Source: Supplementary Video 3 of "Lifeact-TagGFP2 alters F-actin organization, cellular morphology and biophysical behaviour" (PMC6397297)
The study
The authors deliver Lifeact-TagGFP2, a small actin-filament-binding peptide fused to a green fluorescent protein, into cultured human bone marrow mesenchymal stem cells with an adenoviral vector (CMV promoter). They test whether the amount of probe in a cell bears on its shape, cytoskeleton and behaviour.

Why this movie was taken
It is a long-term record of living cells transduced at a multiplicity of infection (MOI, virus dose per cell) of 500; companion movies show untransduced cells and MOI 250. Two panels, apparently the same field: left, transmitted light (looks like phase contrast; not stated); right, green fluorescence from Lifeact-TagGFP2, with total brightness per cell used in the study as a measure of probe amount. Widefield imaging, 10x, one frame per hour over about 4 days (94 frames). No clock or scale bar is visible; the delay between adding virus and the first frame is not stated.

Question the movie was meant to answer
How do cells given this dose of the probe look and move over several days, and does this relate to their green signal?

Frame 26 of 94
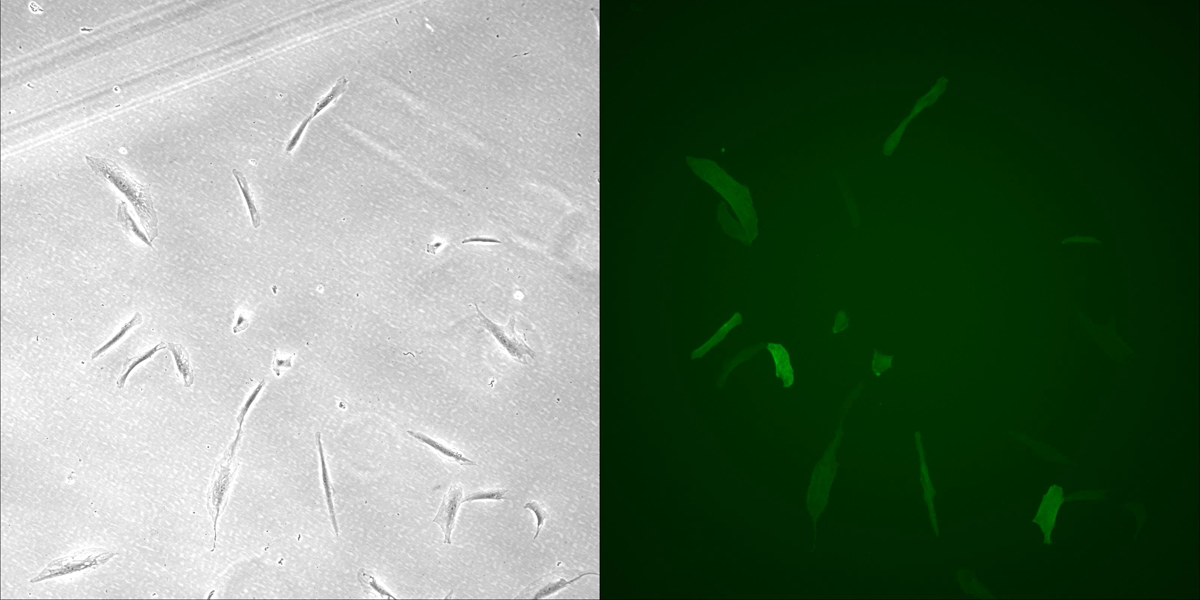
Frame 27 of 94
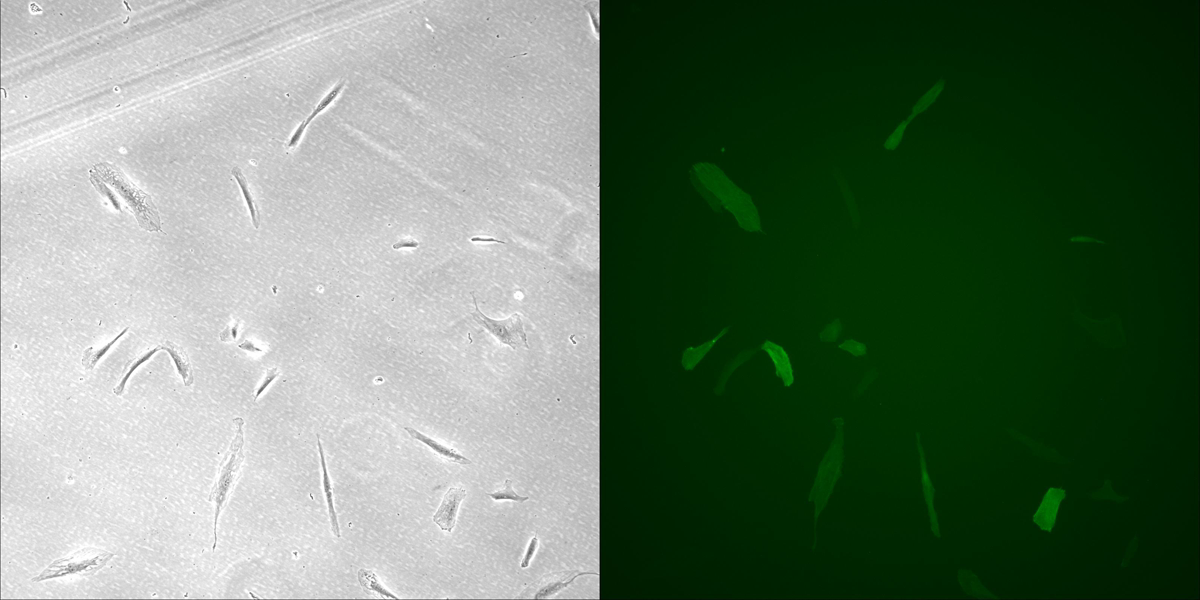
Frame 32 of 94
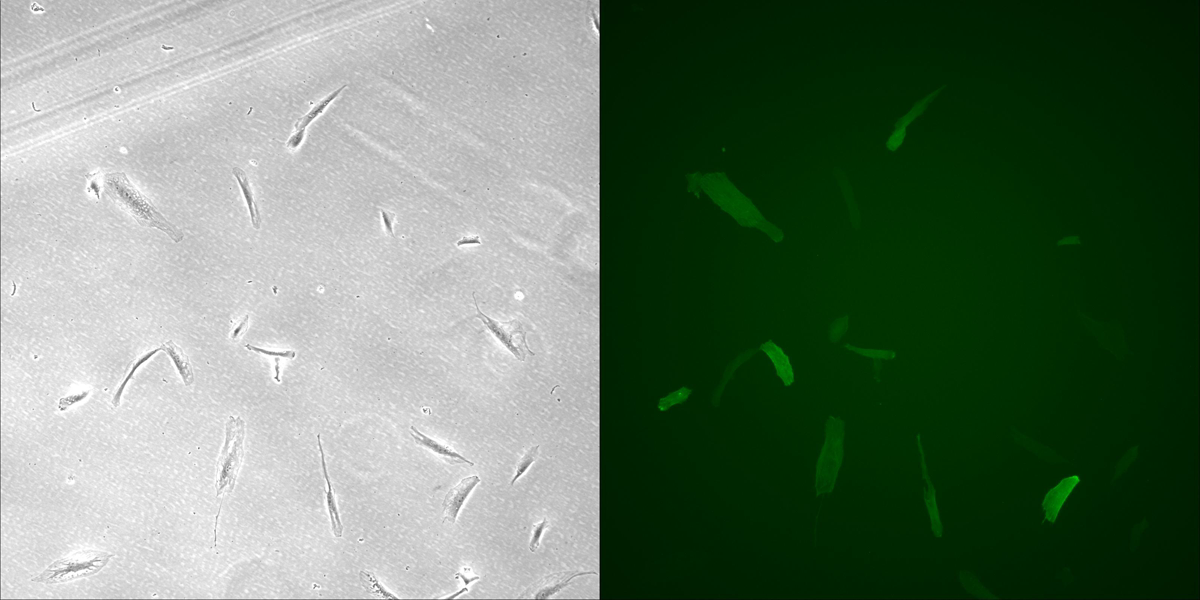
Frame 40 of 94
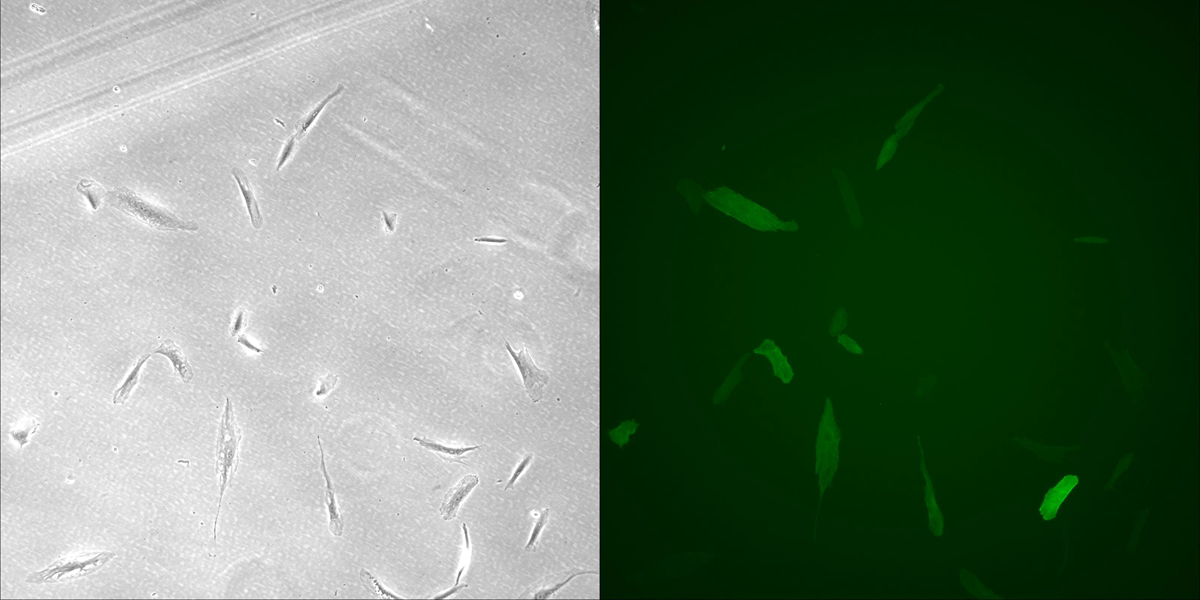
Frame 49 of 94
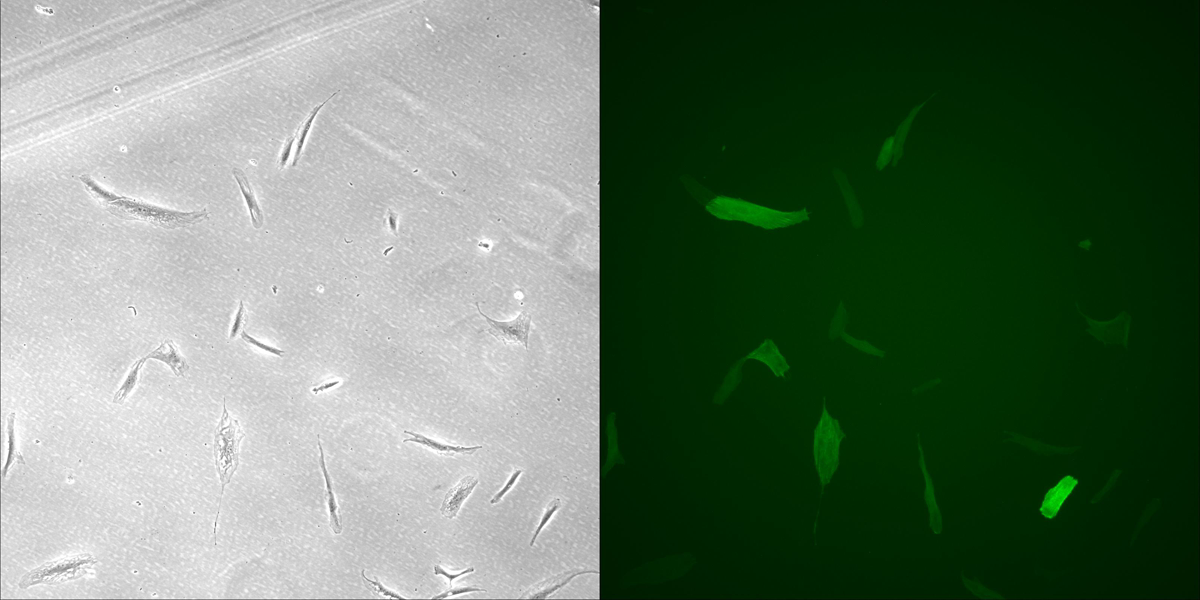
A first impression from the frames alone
Probe levels split into two courses: a few cells keep loading while several others plateau or fade. Cells detectable just after the imaging break do not follow one scaled curve. By eye the central pair and the narrow bottom-centre spindle become dimmer, and the crescent's measured total falls, while three cells rise for two more days. A simple vector-copy difference predicts different slopes but not opposite signs. Inference: candidates are CMV silencing or episome loss, probe turnover, a stress-responsive rise of CMV transcription in the risers, or more bleaching near the better lit field centre, where the central pair lies. If expression feeds back on stress, final brightness is partly an outcome of cell state and not purely a dose, which matters for the study's correlation.

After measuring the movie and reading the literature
Probe mostly rises; few cells lose it
Over about 2.5 days the green actin probe rose by more than a quarter in 18 of 28 tracked cells or cell pairs, stayed within about a quarter in 6, and fell by more than a fifth in 4, two of which looked unhealthy.

Mesenchymal stem cells given an adenovirus encoding Lifeact-TagGFP2 were filmed for about four days. The first reader proposed that cells split into a few loaders and several faders. What counts against this comes first. At MOI 500 only one of twelve tracked cells or pairs lost more than a fifth of its total signal; seven rose by over a quarter and four stayed between. That faller, central cell A, shrinks and looks degenerate late. The named spindle and upper pair end higher, the crescent's loss is transient, and fold changes form a continuum rather than two groups.

The core still stands: signals in one field move in opposite directions. The right-hand cell gains 6.9-fold and the upper-left 4.2-fold, while the central cells end at 0.41 and 0.82 of their start. These losses are 23 and 11 times the background drift of empty masks of the same shape. Fixed apertures keep the signs.

At MOI 250, eleven of sixteen tracks rise, two are flat and three fall. The untransduced movie has no green cells. Across both, 4 of 28 fall, 6 are flat and 18 rise. MOI 250 also tests bleaching: its two strongest fallers are peripheral, and two near-central cells go opposite ways. Bleaching by position alone is therefore unlikely, although the MOI 500 trend with distance (p=0.08) leaned towards it.

Ill health is a stronger rival than I first allowed: two of the four fallers become compact or rounded. The other two, MOI 250 cells 8 and 10, look intact, and no division was seen in three-hourly images of six declining tracks. Cell 8 halves in about 25 hours, compatible with ordinary probe turnover.

My inference, at about 0.6, is that cells differ in how much and how long they make the probe while existing probe is lost. Cause is untested: transcripts, vector DNA, turnover and viability were not measured. Stress feedback is not shown; early level predicts gain at MOI 250 but not MOI 500, and early and late levels keep their ranking.

The source reports variable uptake and a population rise, with no multi-day single-cell traces in its text or in Figs 2 and 7. Supplementary figures were read only as captions, since the Word file could not be shown. Heterogeneous transient expression at single-cell level and CMV decline in stem cells are already in print. This is an ordinary case: a caution that a cell's probe level changes over days.

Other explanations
1. Dying or leaking cells: about 0.2 as the main cause, and likely in 2 of the 4 fallers. MOI 500 central A and MOI 250 cell 4 become compact or rounded; cell 4 is also in a crowded area where tracking is less certain. Against: cells 8 and 10 look intact. No viability stain exists.
2. Position-dependent bleaching alone: about 0.05. For: both MOI 500 central cells are near the centre (57, 67 px), and fold against distance is rho 0.52, p=0.08. Against: MOI 250 rho -0.18, p=0.51; fallers 8 and 4 lie at 236 and 298 px, and cells 10 and 15 at 86 and 95 px go opposite ways (0.75, 2.71). Uniform bleaching may add to a shared loss.
3. Thinning, focus or mask error: about 0.05. Fixed apertures and wider masks keep the sign. The crescent spreads 35% with nearly constant total, so its later dimming by eye is mostly spreading.
4. Division: not seen in phase images every 3 h for six declining tracks (central A, B, crescent, cells 4, 8, 10); intervening frames not scored, and cell 4's crowded track is hard to read.
5. Permanent CMV silencing or vector loss: cannot be separated from transcript decay in steady fallers; disfavoured in the two that recover.
6. Stress-driven CMV activation in risers: about 0.1. CMV in adenovirus responds to NF-kB-linked stimuli, but nothing here measures stress or separates it from vector load.

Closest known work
Nearest: PMC5775383 (opened at passages), single-cell GFP kinetics in transiently transfected CHO cells with a high-producing subpopulation. Same: heterogeneous single-cell expression. Differs: lipid-plasmid delivery, suspension cells, no actin probe; I saw no opposite signs in the passages read. Left as new here: only that, in these two hMSC movies, 4 of 28 tracks fall while 18 rise.
PMC6397297 (source, opened): same movies; population rise and peak, no multi-day single-cell traces found.
PMC3680377 (opened at passages): CMV-GFP falls to 49% (day 21) and 38% (day 28) of day 7 in human adipose stem cells; lentivirus, population, weeks.
PMC4430915 (opened at passages): mean adenoviral GFP scales with MOI; population cytometry to 48 h.
PMC4273089 (opened at passages): NF-kB-linked stimulation raises CMV-driven adenoviral expression; plausibility only.
PMC4769141 (opened at passages): same probe vector in hMSCs; no multi-day traces in passages read.

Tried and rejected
Frame gain drift (stable to about 1%). Position-dependent bleaching alone (not supported at MOI 250). Two-class split (not supported, small n). Background error (null masks, fixed apertures agree). Tracking across frames 25/26 (abandoned). Separate traces of the upper pair (unreliable; total used). Dilation-0 test (code error). Division as the cause (none seen at 3 h sampling). Opening supplementary figures as images (failed).

